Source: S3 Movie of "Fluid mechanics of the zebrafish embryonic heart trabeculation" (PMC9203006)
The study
The authors image beating hearts of zebrafish embryos and use the images to build moving-wall computer simulations of flow and wall shear stress at the endocardium, the inner lining of the heart. The ventricle's lining has ridges and grooves (trabeculation).

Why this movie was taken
It shows the lining and blood cells together in a beating heart. The embryo is a cross of two transgenic lines, with no other treatment stated. Green is fli1a:Gal4ff;UAS:EGFP-CAAX, a membrane-targeted EGFP in the endocardium; magenta is gata1:DsRed, expressed in blood cells. Overlap of the two looks white or grey. Single panel, spinning-disc confocal, 40X water objective. The age is probably 3 days post fertilization, as in the matching figure. Imaging was at 100 frames per second, about 25 frames per heartbeat; playback speed is not stated and frames repeat. Scale bar 30 µm. Red and blue arrows on the opening frame were added by the authors to point out some cells. The heart chambers are not labelled.

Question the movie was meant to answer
Where are cells carrying each marker in the heart, and how do they move relative to the lining as it beats?

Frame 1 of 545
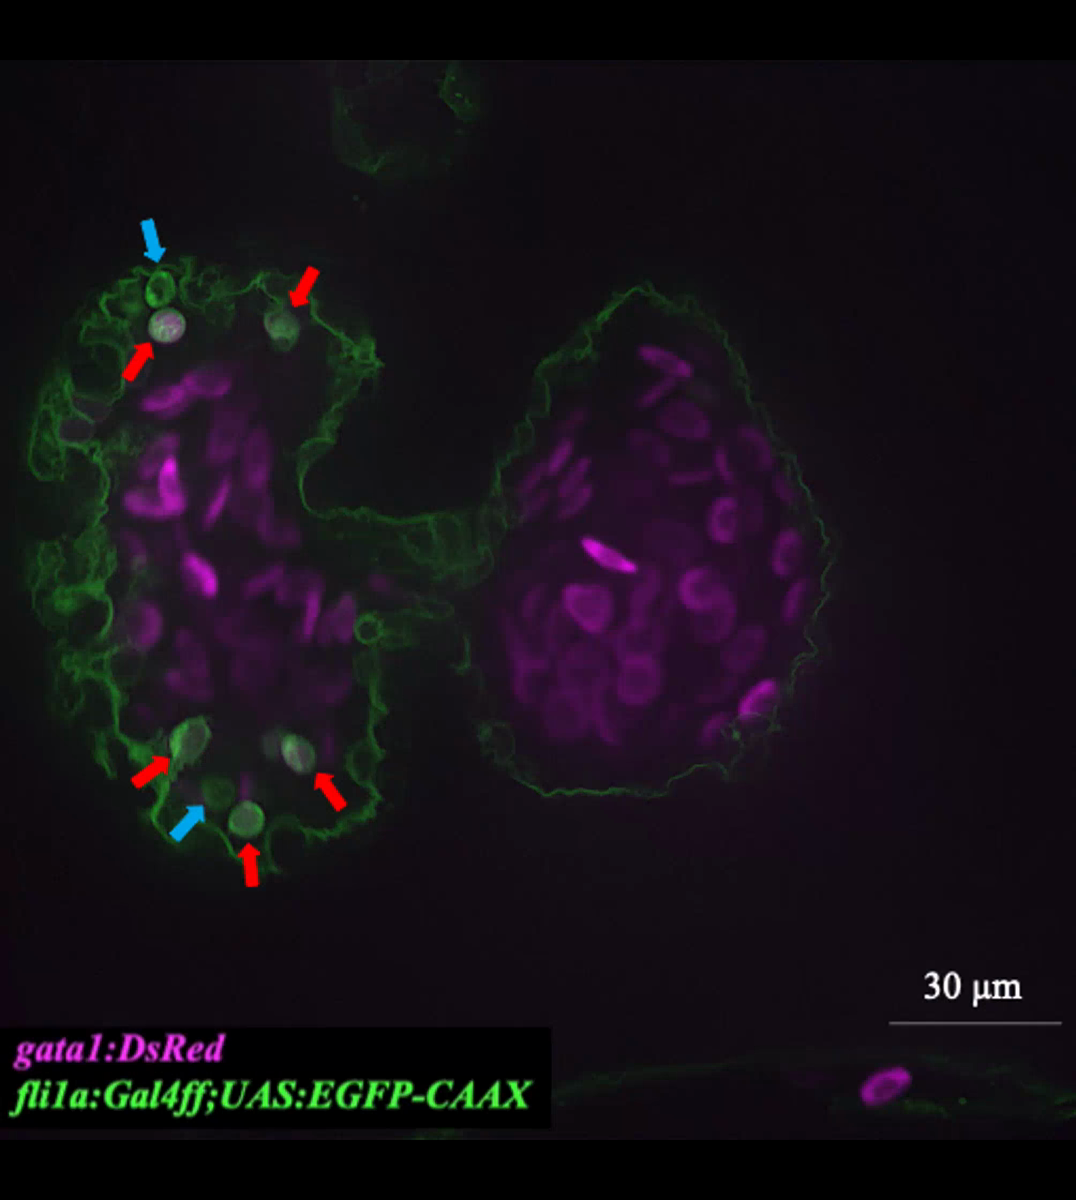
This is the beating two-chambered heart of a zebrafish embryo, in which the atrium pushes blood through the atrioventricular canal into the ventricle, and the ventricle ejects it. Membrane EGFP outlines the endocardium, while the myocardium that drives the beat is unlabelled. The chamber with deep folds along its outer wall is the ventricle: its endocardium dips between forming muscular ridges, whereas the atrial lining is a thin, nearly smooth sheet. The narrow neck joining them, where the lining looks thicker, is the canal, where valve leaflets form.

gata1:DsRed marks the blood cells, mostly flattened ellipses consistent with erythrocytes seen at different tilts. They fill the atrium, which looks distended, and the central ventricular lumen, so neither chamber is emptied; one frame cannot give flow direction or exact phase.

The puzzle is a third population. Several rounder ventricular cells carry both markers (red arrows), and others show EGFP with little or no DsRed (blue arrows). They lie near the lining at both ends of the ventricle; the atrium shows only one very faint, out-of-focus EGFP blur near its tapered end. In other zebrafish hearts at about this age, rounded blood progenitors, many of them gata1:DsRed-positive, sit attached to the endocardium (PMC11366026). These could be the same, or blood cells retaining EGFP. The coming beats test whether they move with the wall, suggesting attachment or trapping, or travel with the blood.

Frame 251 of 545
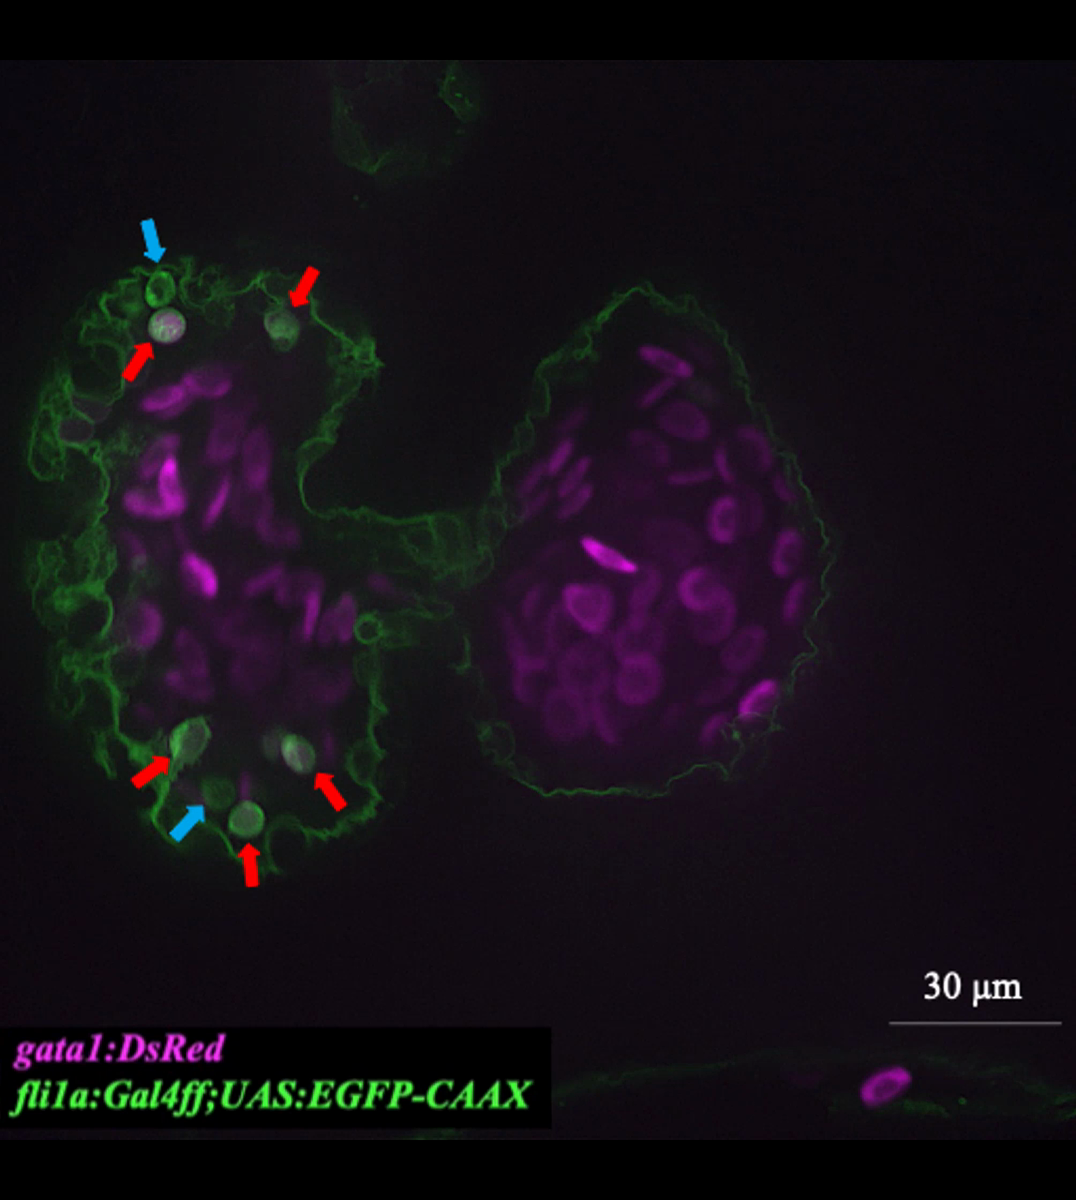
The heart has not moved on: this is still the same instant of one beat. Even the free erythrocytes in the atrium and ventricle keep their exact positions and tilts, as does the one in the vessel outside the heart, and the endocardium keeps every fold. Flowing blood could not hold one arrangement from one camera exposure to the next while the wall also stood still. A stopped heart is a poor explanation too, because loose cells would still drift a little, so the movie is almost certainly holding its opening image while the arrows are shown.

The stillness of the double-labelled and EGFP-only cells therefore says nothing about attachment, since the circulating cells are equally still. Whether they are anchored to the ventricular endocardium, lodged between its ridges or carried by the blood remains open until wall and blood are seen moving.

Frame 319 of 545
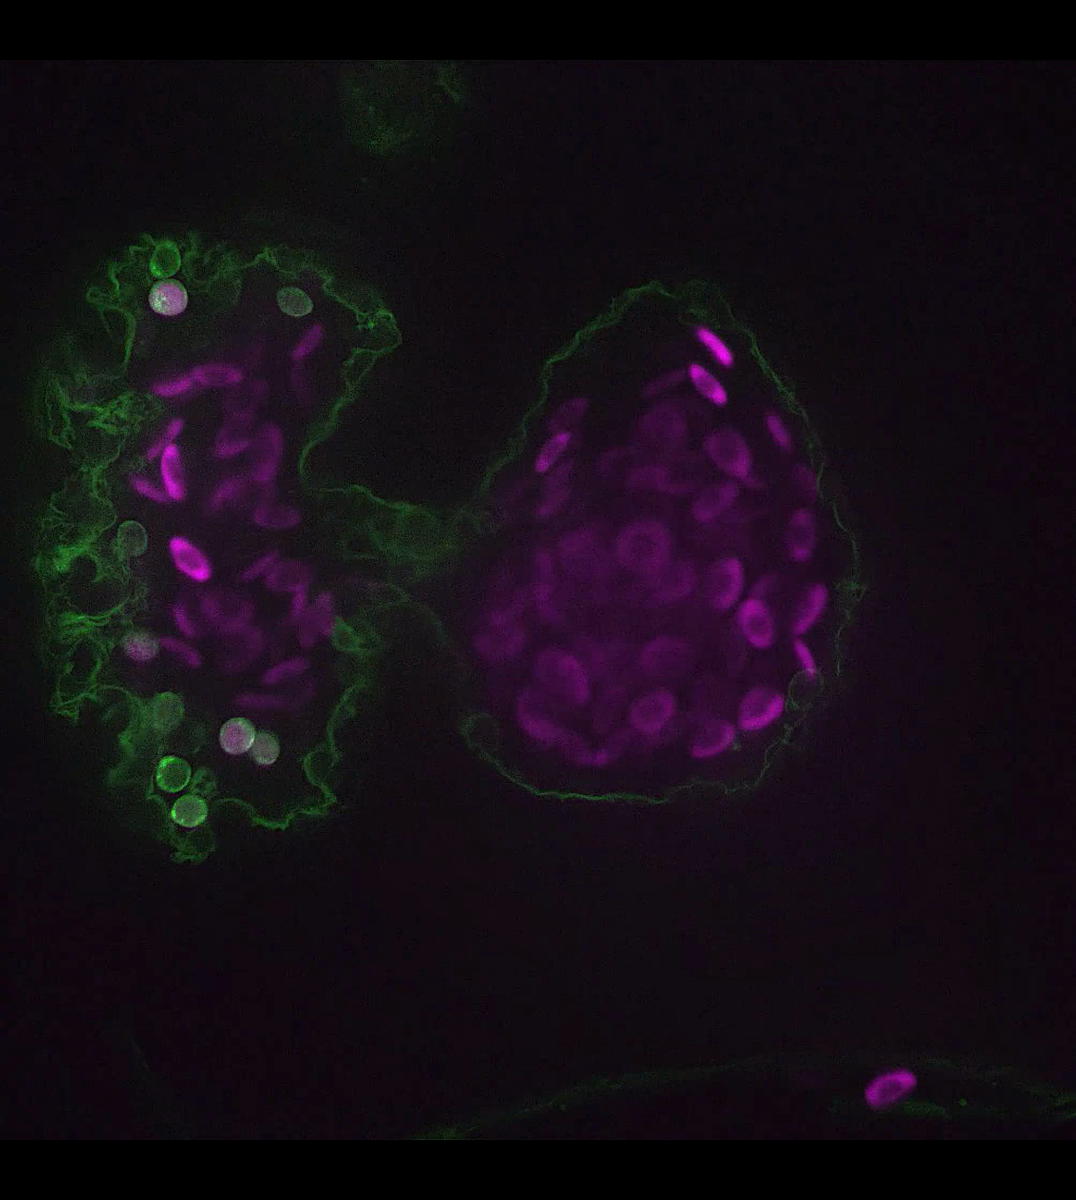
The heart is now moving, which confirms the earlier hold, and the atrium is filling. Its outer lining bulges outward and its erythrocytes rearrange. The ventricle tilts and changes shape with only a slight loss of area in this plane: one end rises while the lining at the other shifts toward the trabeculated wall. The canal holds no blood, and no erythrocyte is seen crossing it while the atrium swells. A relaxing ventricle would be expected to draw blood in, so the ventricle is more likely already in contraction, with its valve closed, though one optical plane cannot give volume.

The double-labelled and EGFP-only cells follow their local wall. The upper pair rises about 5 µm with the lining, keeping its spacing, and the lower group shifts about 5–10 µm with its side of the ventricle, while most central erythrocytes move only a few micrometres. That favours attachment or lodging between ridges, but part of a beat cannot exclude slow eddies carrying them. More labelled cells now appear beside the ridges, probably because tissue is moving through the focal plane.

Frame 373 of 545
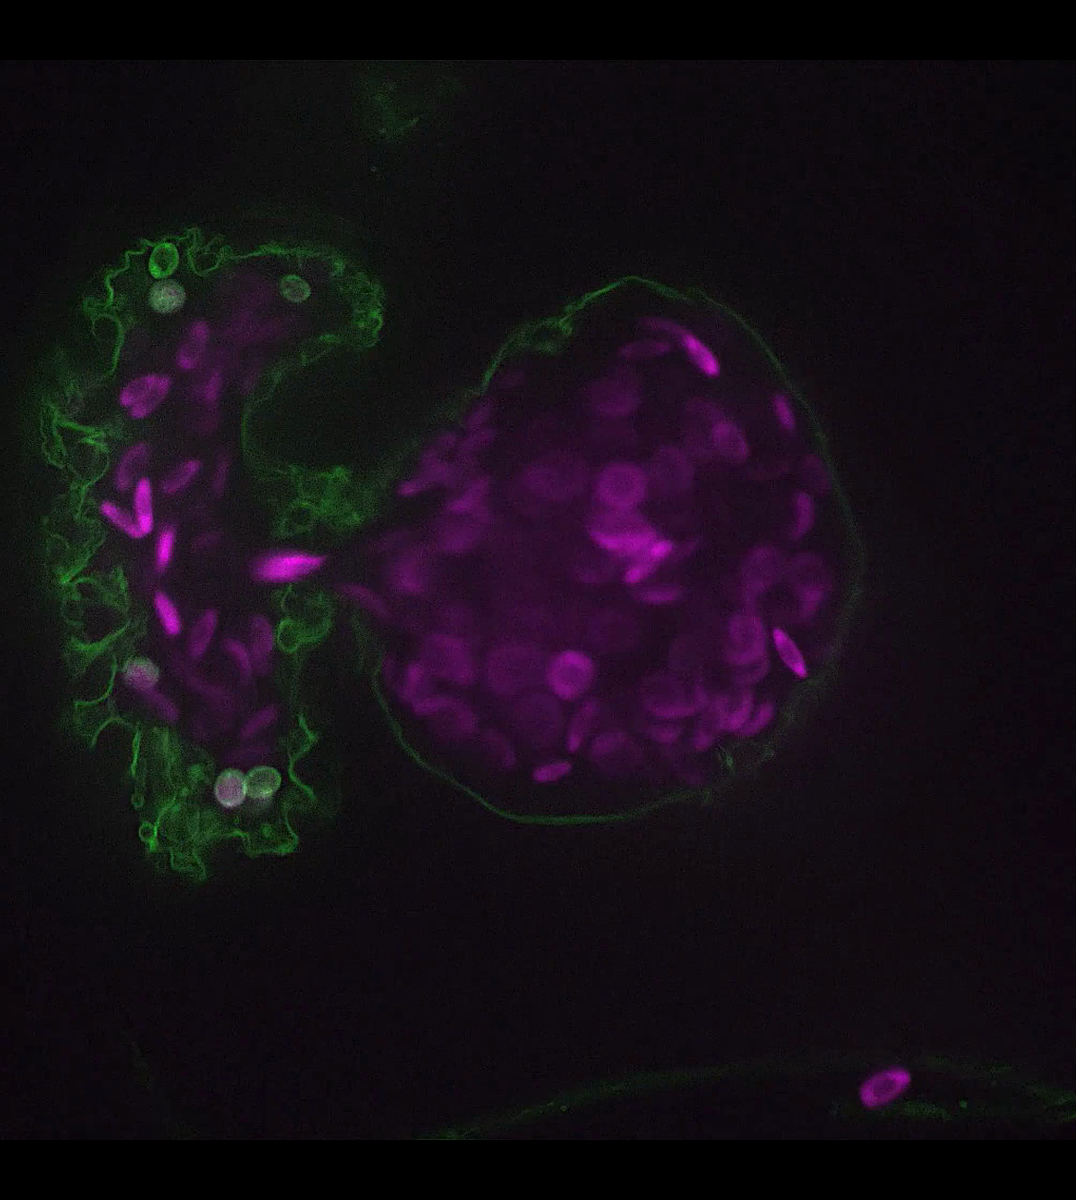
The ventricle is contracting, then begins to take in blood near the end of this interval. Its smooth inner wall closes on the trabeculated wall, crowding the erythrocytes into a narrower lumen, so the contraction reading of the last note now looks right. The exit of blood is not in this plane. As the canal is drawn toward the ventricle, the atrium widens and its wrinkled lining pulls smooth, so ventricular shortening probably helps it fill.

As the narrowing slows, an erythrocyte enters the canal from the atrium and slips between the thickened leaflets, looking elongated from squeezing or motion blur. The valve has therefore opened, and with no clear atrial shrinkage, falling ventricular pressure may start this flow.

The upper labelled cells barely move while nearby erythrocytes rearrange, strengthening the case for retention. The lower pair stays together but approaches the end wall, so it may be loosely tethered or pushed there by blood.

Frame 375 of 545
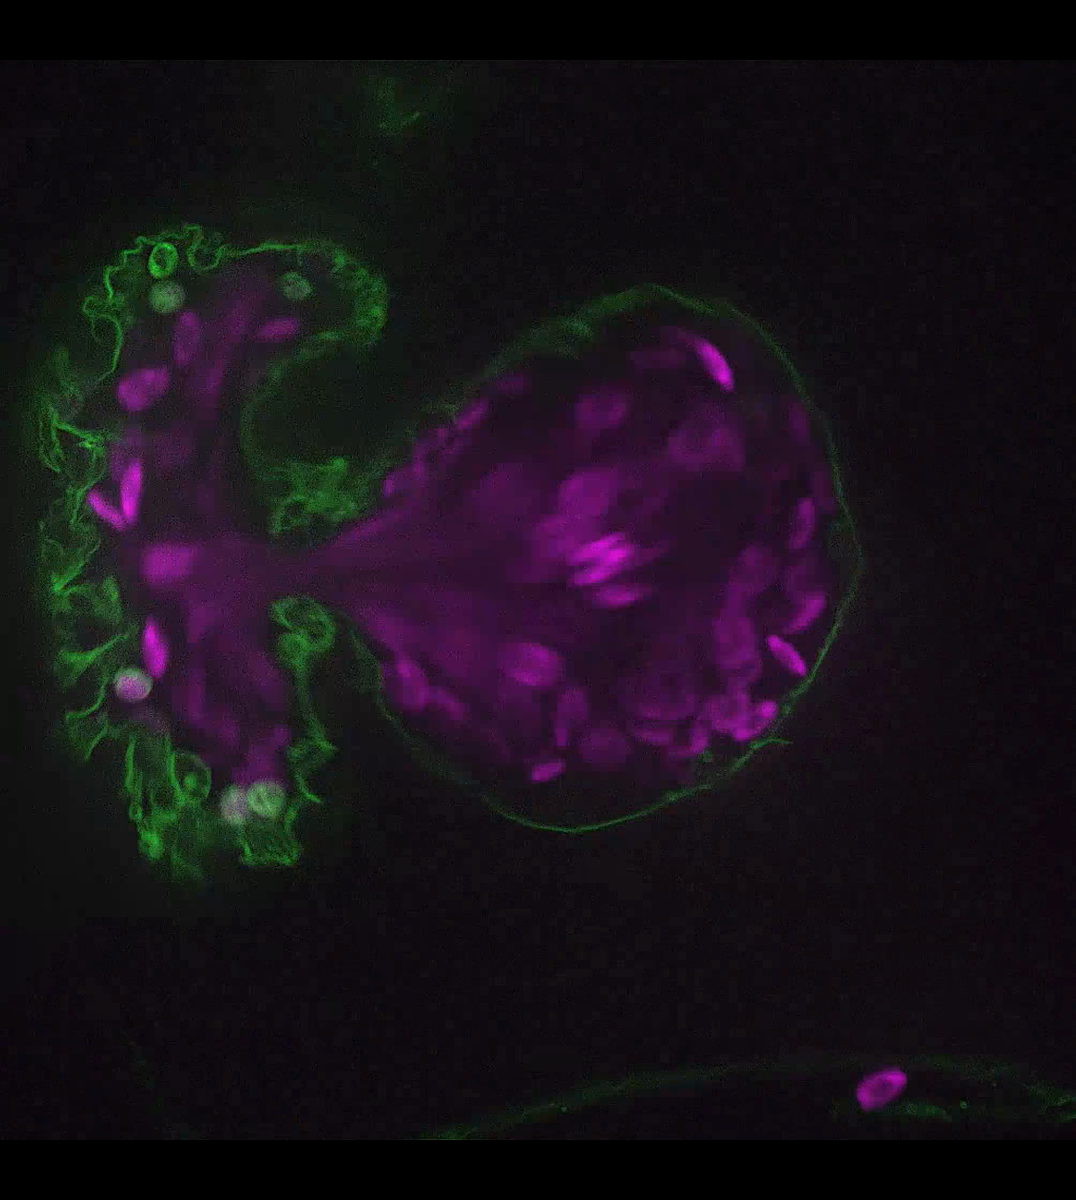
The ventricle is now filling fast: the single erythrocyte that entered the canal has been followed by a stream. Blood cells smear into streaks that converge from the atrium, pass between the parted leaflets and fan out in the ventricle toward the trabeculated wall. Within one exposure they cross much of the canal, which suggests speeds of millimetres per second. Streaks give only the axis; the direction rests on the cell that entered just before.

The atrium's canal end draws into a funnel while its far wall hardly moves, so atrial contraction is probably now adding to ventricular suction, which I stressed earlier. Ventricular blood is also smeared along the lumen on both sides of the inflow, consistent with the stream dividing at the trabeculated wall.

The upper labelled cells stay put while erythrocytes beside them rearrange. The lower pair moves outward about as far as its end wall, favouring loose attachment or trapping over free transport, though inflow could push the pair too.

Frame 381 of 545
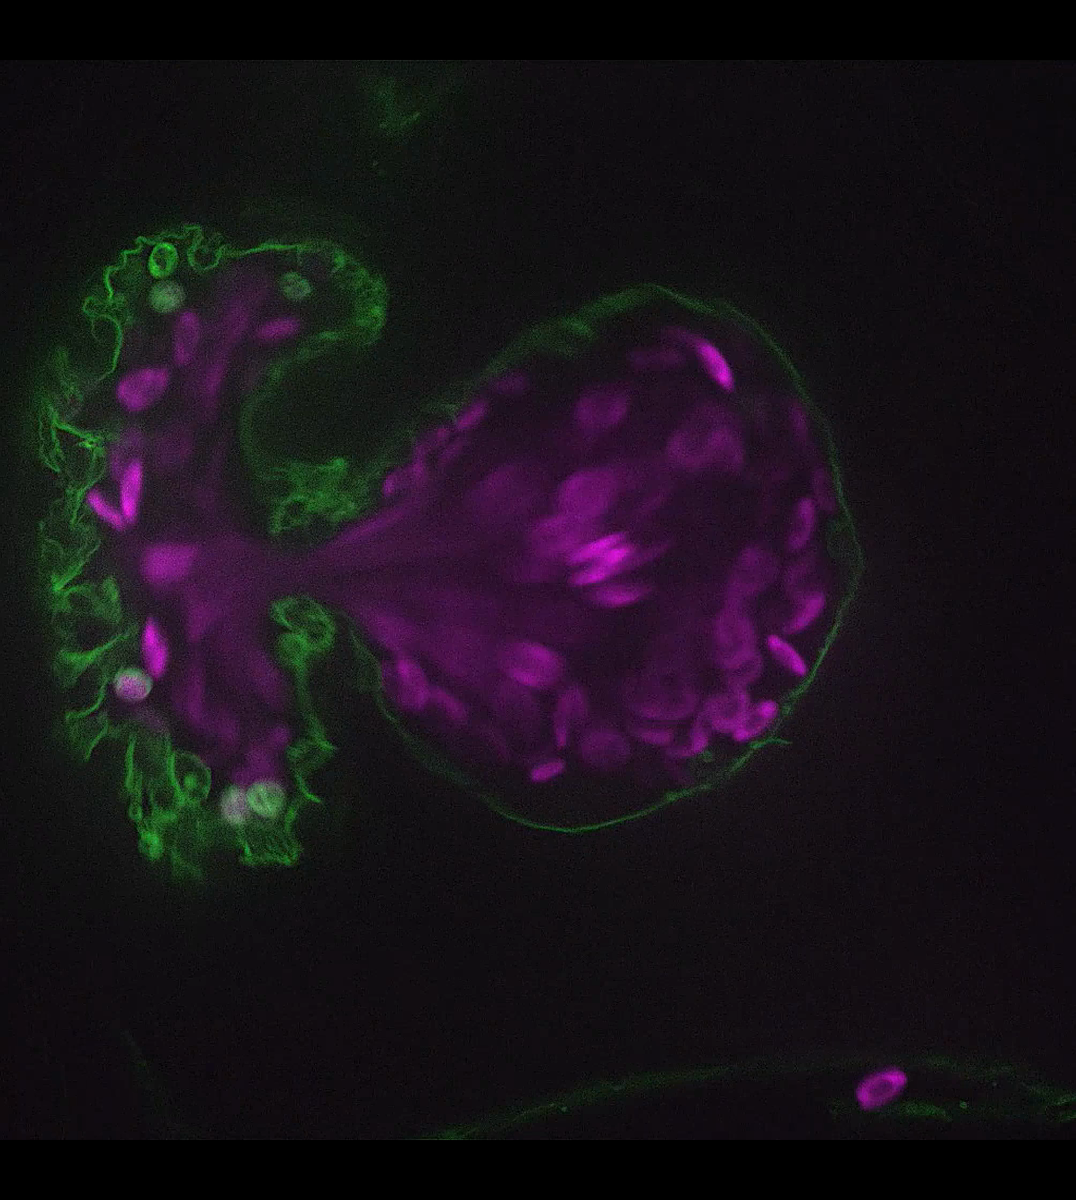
The heart has not advanced: this is the same instant of ventricular filling, with the atrium still funnelled toward the open canal. Even the fastest blood, smeared between the valve leaflets, keeps exactly the same streaks, and every slower erythrocyte and endocardial fold keeps its place. Flowing blood would redraw those streaks with each new exposure, so this is one recorded image repeated, not a pause in inflow.

The stillness of the double-labelled and EGFP-only cells is therefore no further evidence that they are held at the ventricular lining. The preceding change, from frame 373 to 375, may span only about 10 ms, so the upper cells' steadiness beside moving erythrocytes suggests retention only briefly. The test is whether they keep their places through the rest of filling and the next contraction.

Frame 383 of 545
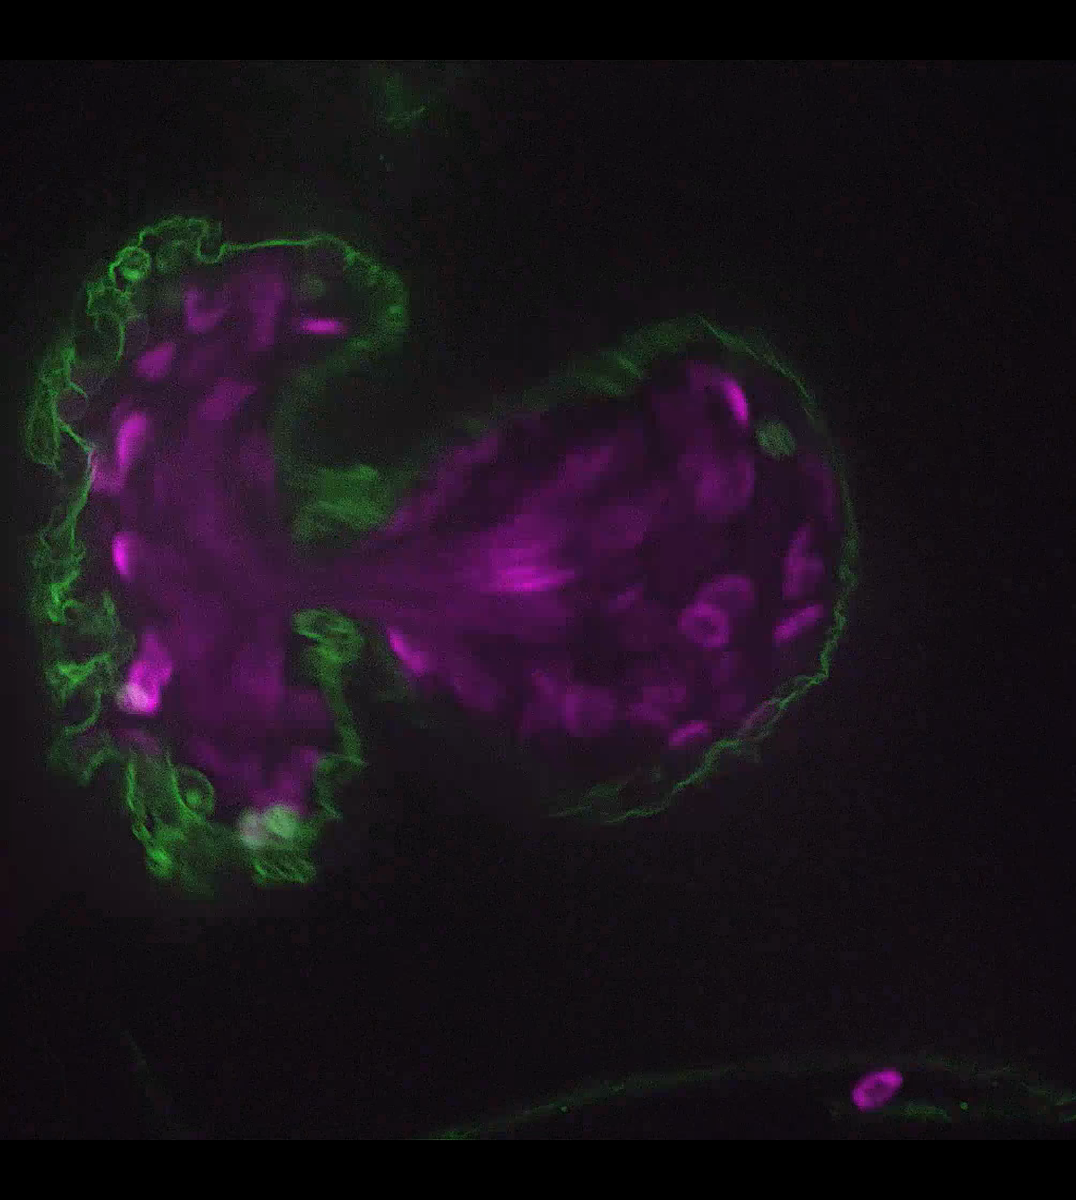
The atrium is now clearly contracting and driving blood into the relaxing ventricle, which supports the earlier guess that atrial force joins ventricular suction. The atrial outline shrinks from both sides, and part of its lining crumples, probably because the shortening myocardium leaves the thin endocardium slack. Meanwhile the ventricular walls move apart. Streaked blood spans the open canal and spreads toward both ends of the ventricle, while several erythrocytes beside the trabeculated wall stay sharply outlined, consistent with slower flow there.

The lower double-labelled pair stays together and moves outward with its end wall, and the ring-shaped EGFP cell in the upper ventricle shifts with the adjacent lining. This favours attachment or trapping, but the upper double-labelled cells have faded or left the plane, so they cannot be followed.

A rounded EGFP-positive cell, with no more DsRed signal than the EGFP-only ventricular cells, has come into focus inside the atrium near its wall. Such cells are therefore not confined to the ventricle. It may be the cell seen as a faint blur in the opening view, or a circulating one.

